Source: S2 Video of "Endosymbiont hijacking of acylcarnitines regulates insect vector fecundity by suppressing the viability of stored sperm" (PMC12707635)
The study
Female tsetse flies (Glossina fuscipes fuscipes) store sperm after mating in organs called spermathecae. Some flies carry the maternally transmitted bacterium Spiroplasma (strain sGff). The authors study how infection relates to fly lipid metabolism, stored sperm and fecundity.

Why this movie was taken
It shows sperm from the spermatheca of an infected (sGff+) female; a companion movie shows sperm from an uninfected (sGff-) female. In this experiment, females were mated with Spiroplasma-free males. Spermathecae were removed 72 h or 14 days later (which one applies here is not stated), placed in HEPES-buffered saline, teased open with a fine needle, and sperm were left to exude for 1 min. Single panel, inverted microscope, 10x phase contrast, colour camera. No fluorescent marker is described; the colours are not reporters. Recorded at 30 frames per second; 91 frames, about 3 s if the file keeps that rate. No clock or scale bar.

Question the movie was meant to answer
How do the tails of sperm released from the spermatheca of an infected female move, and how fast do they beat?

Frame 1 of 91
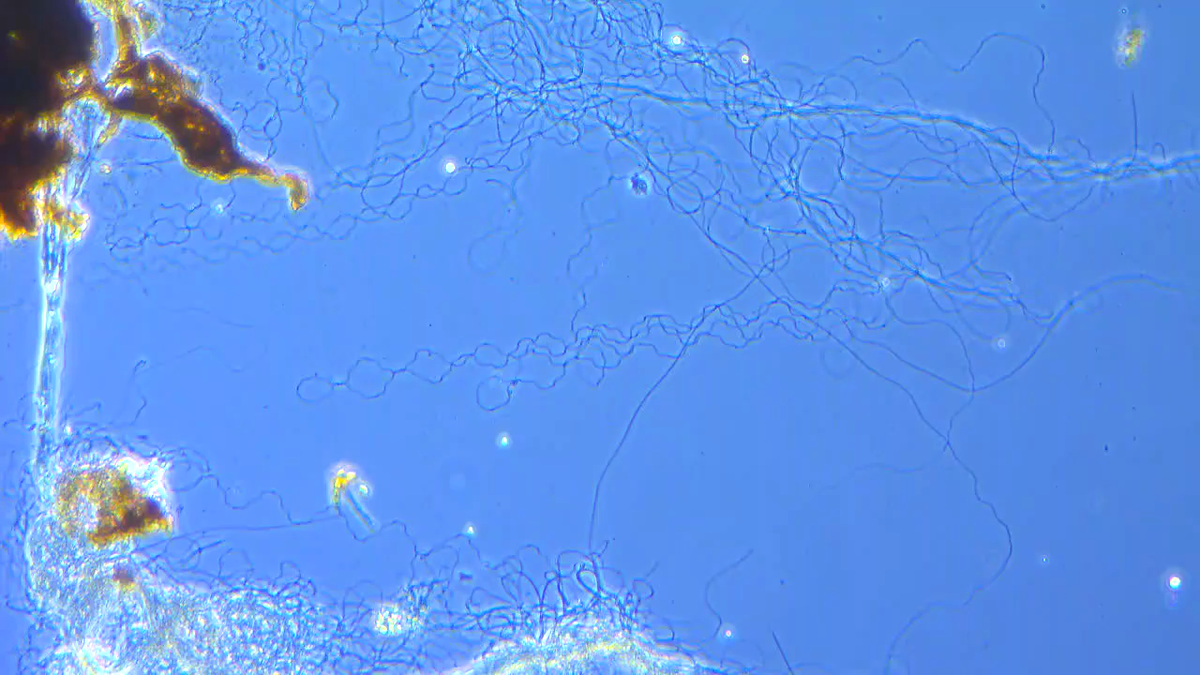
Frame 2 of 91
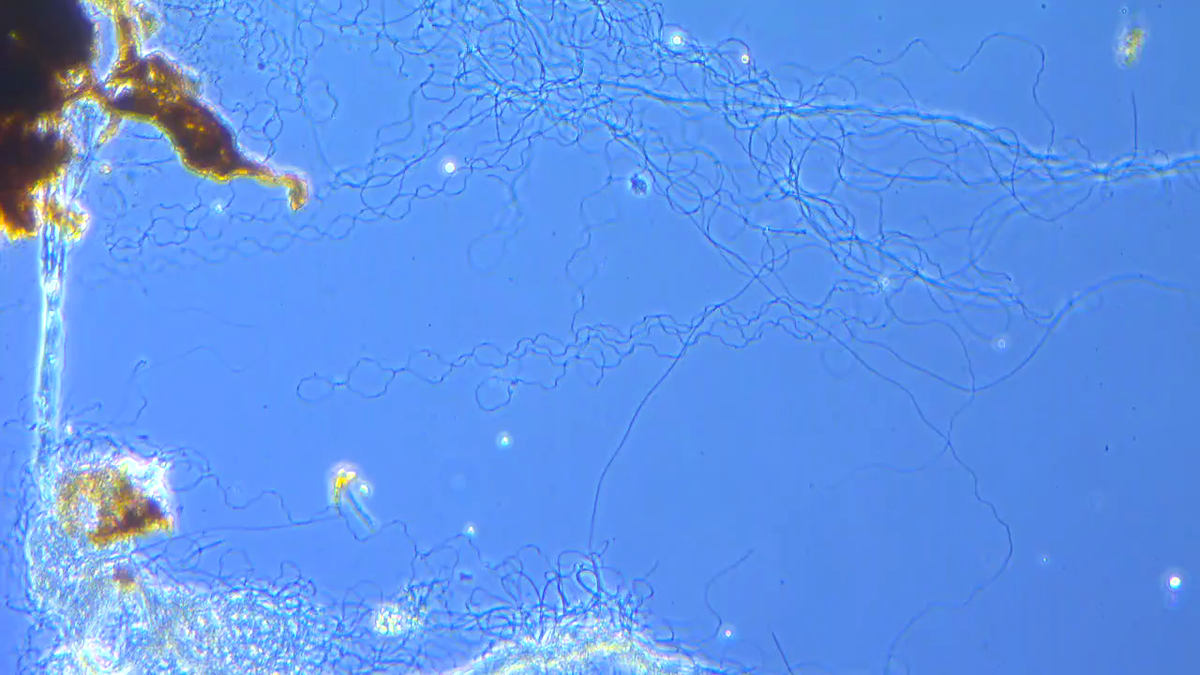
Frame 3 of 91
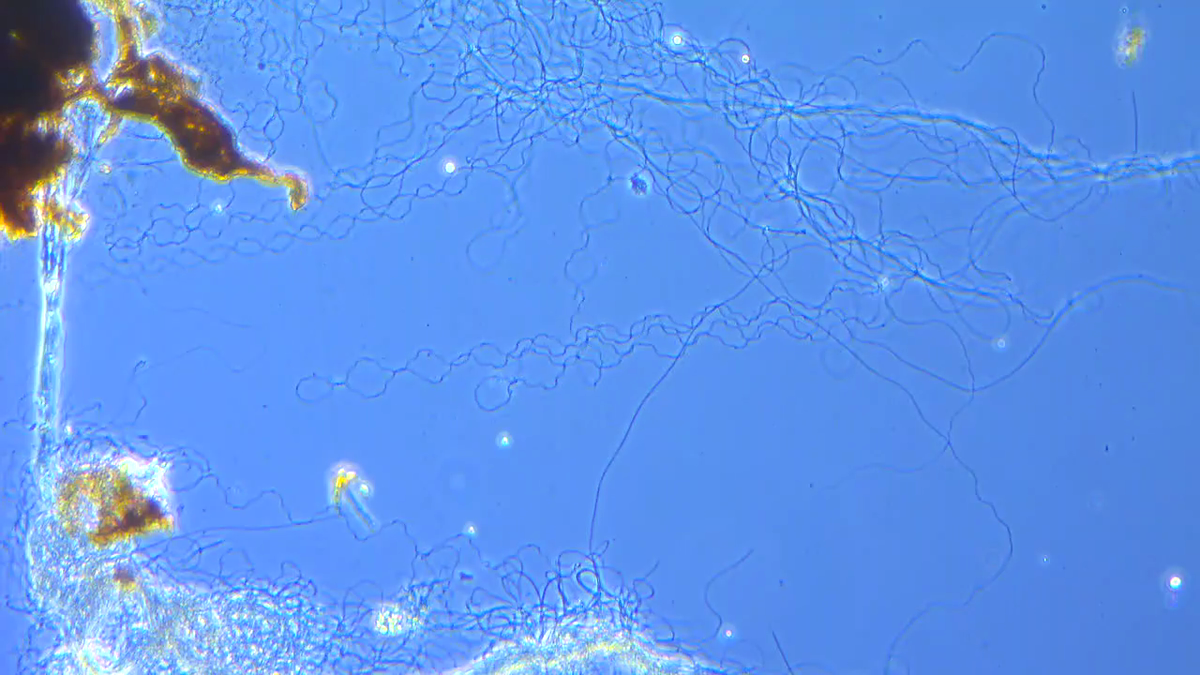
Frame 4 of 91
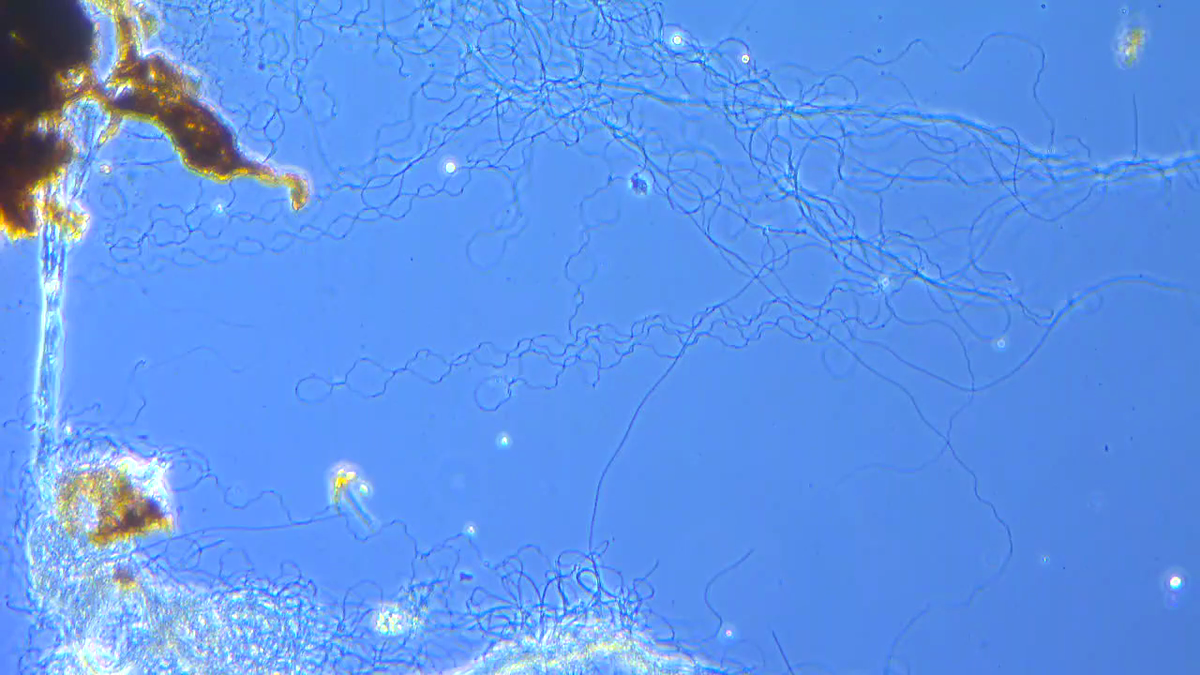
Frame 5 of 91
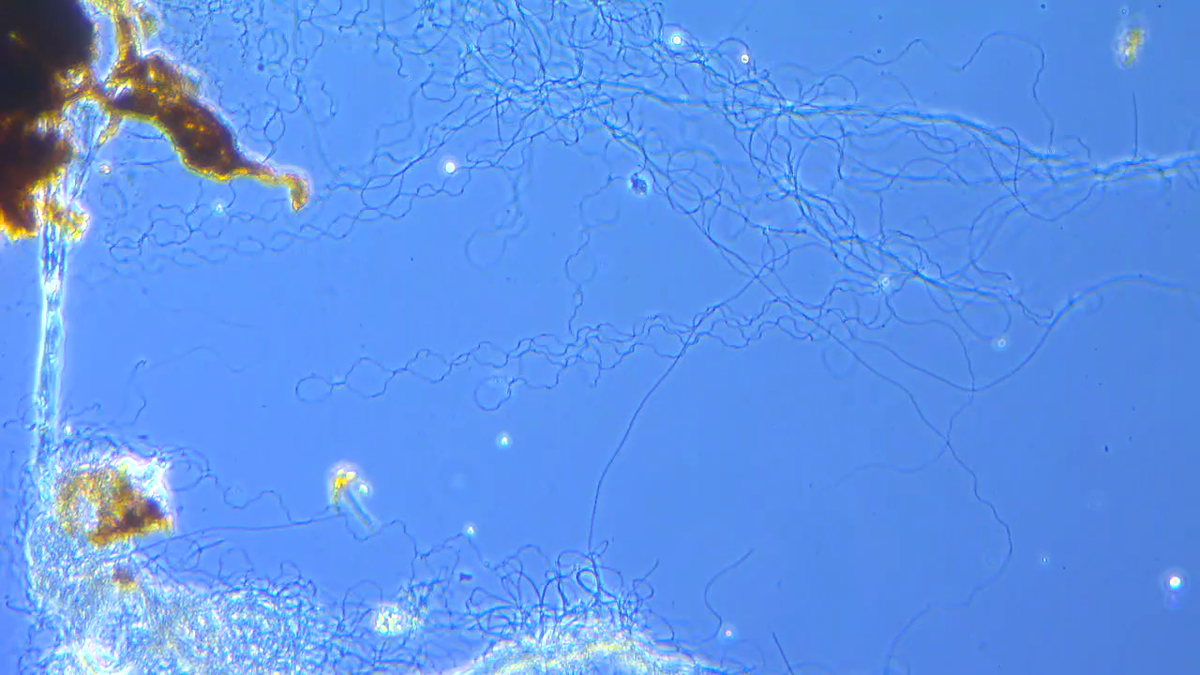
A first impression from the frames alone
The long chain may be winding up like a plectoneme, with closer crossings near its end. Early frames show a rounded end loop followed by one wide loop and then flatter ones. By about frames 67-91 the same outer stretch appears as a more regular row of narrower lens-shaped loops, while the end loop creeps outward and goes from oval to round and back to oval. If real, crossings are being added or redistributed, so the chain's large loops are not simply fixed. A twisted, folded filament relieves torsion by winding around itself with an end loop; dynein activity could supply torsion if the beat has a helical component. This is inference. Changing phase between two planar waves on the limbs could give the same projection.

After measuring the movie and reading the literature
Looped sperm chain reshuffles its crossings; winding unproven
In two of three measured chains made of two criss-crossing sperm-tail strands, one from an infected and one from an uninfected tsetse fly, neighbouring loops traded size over three seconds while their number stayed the same as far as could be resolved; winding up was not shown, and fluid was drifting past the chains.

Sperm released from a tsetse spermatheca hang from a tangle as chains: two limbs crossing repeatedly, joined by a round end loop. The first reader suspected the long chain is winding up.

What could not be tested comes first. Crossing handedness and depth are not visible at 10x, and there is no immotile control. Fluid drifts along the chains in both movies (a speck moved 31 px in 42 frames here). Active winding therefore cannot be established from these records.

The shape change itself is real. The end loop moves 16 px outward and goes oval, round, oval. One wide loop narrows from 41.5 to 13 px while the next lens opens from 4 to 26.5 px and the next loop closes from 35.5 to 18 px. Neighbours are anticorrelated (r -0.81 to -1.0), and nodes move in alternate directions. What looked like closer crossings is an evening-out: the five-node stretch is 128 then 124 px. More nodes are resolved late than early, but these trace back to bars where the limbs were merged in frame 1.

Simple winding predicts something else. In toy models, rotation or added twist moves all nodes one way and leaves widths equal; equal waves make all loops grow together. A relative sideways offset of the limbs gives the observed pattern. Of 32 sign patterns for the loops, the alternating one, meaning true crossings, fits jointly best: one drifting offset explains 84% of the change, against 14% if the limbs never cross. Against it, the fit falls to 74% in the second half of the movie, the sign is assumed, and a touching-limbs description with a more complex mode does nearly as well.

Generality is limited. In the uninfected movie, one chain trades loop sizes (r -0.91 to -0.99), though its nodes do not strictly alternate and its second-half fit is poor. The other chain does not: its nodes all move together. The count is 2 of 3 chains, one infected and one uninfected, so this is not a Spiroplasma effect.

The cause is open. One nearby loop goes open, edge-on and open again with its blurred side changing over, suggesting out-of-plane turning. Passive drag or relaxation is at least as simple.

The paper reports beat frequency only. The nearest work opened shows torsion waves in single sperm; ten searches found nothing on folded insect sperm chains. I rate redistribution as real and modestly interesting, and winding as not shown. Focal scanning for tens of seconds, without flow and beside immobilised sperm, would decide it.

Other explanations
1. Net winding of a plectoneme, about 15%. For: possible out-of-plane turning; more nodes resolved late. Against: graded twist or rigid rotation moves all nodes one way with no width change, main chain nodes alternate; late nodes trace back to merged bars; tip advances. A pair of crossings made by sliding overlap adds no net twist, so even extra nodes would not prove winding. Winding on top of an offset is not excluded; a rotating helix with an offset also anticorrelates widths, though its nodes all move one way.
2. Changing phase or amplitude of equal waves on the limbs, about 5%: lenses would grow together or nodes shift together.
3. Limbs touching side by side without crossing, about 20%: its leading mode explains nearly as much (87% vs 91%; S1 91% vs 95%) but needs a mode alternating from lens to lens.
4. Passive drag from the measured flow, or relaxation of the released tangle, as driver, about 45% (a cause, compatible with the geometry above). For: speck drift toward the tips in both movies, tip advance in the same direction. Against: nothing decisive.
5. Stage drift, focus or codec artefact, under 2%.

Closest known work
Nearest opened: PMC8249298 (passages), holography of human sperm with torsion waves and non-planar beat. Same: a beating flagellum can have an out-of-plane component. Differs: single free sperm, no folded chain.
PMC6023239 (passages): large out-of-plane waves in mouse sperm, torsion discussed. Same difference.
PMC8478229 (passages): same fly and assay, beat frequency only in the passages read.
PMC5224516 (not opened, abstract): DNA plectonemes, analogy only.
Left as new: the measured trading of loop size along folded insect-sperm chains in 2 of 3 chains. Ten searches found no report, but they cover only titles and abstracts of open papers.

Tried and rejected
- First tracker merged c1 and c2; replaced. c1 and c2 before about frame 40 remain weak.
- Fast-ripple kymographs: noisy and possibly aliased; no claim.
- Automatic width of the third loop: contaminated by neighbours; pictures only.
- Whole-pattern axial shift: best at zero; a weak test alone.
- All sign patterns: supports alternation over the whole movie, weak for S1 frames 45-91.
- S1 bottom chain: went against generality.
- Main movie's second chain: viewed only, too few resolved loops and debris; not counted.
- First toy simulation crashed, rewritten.

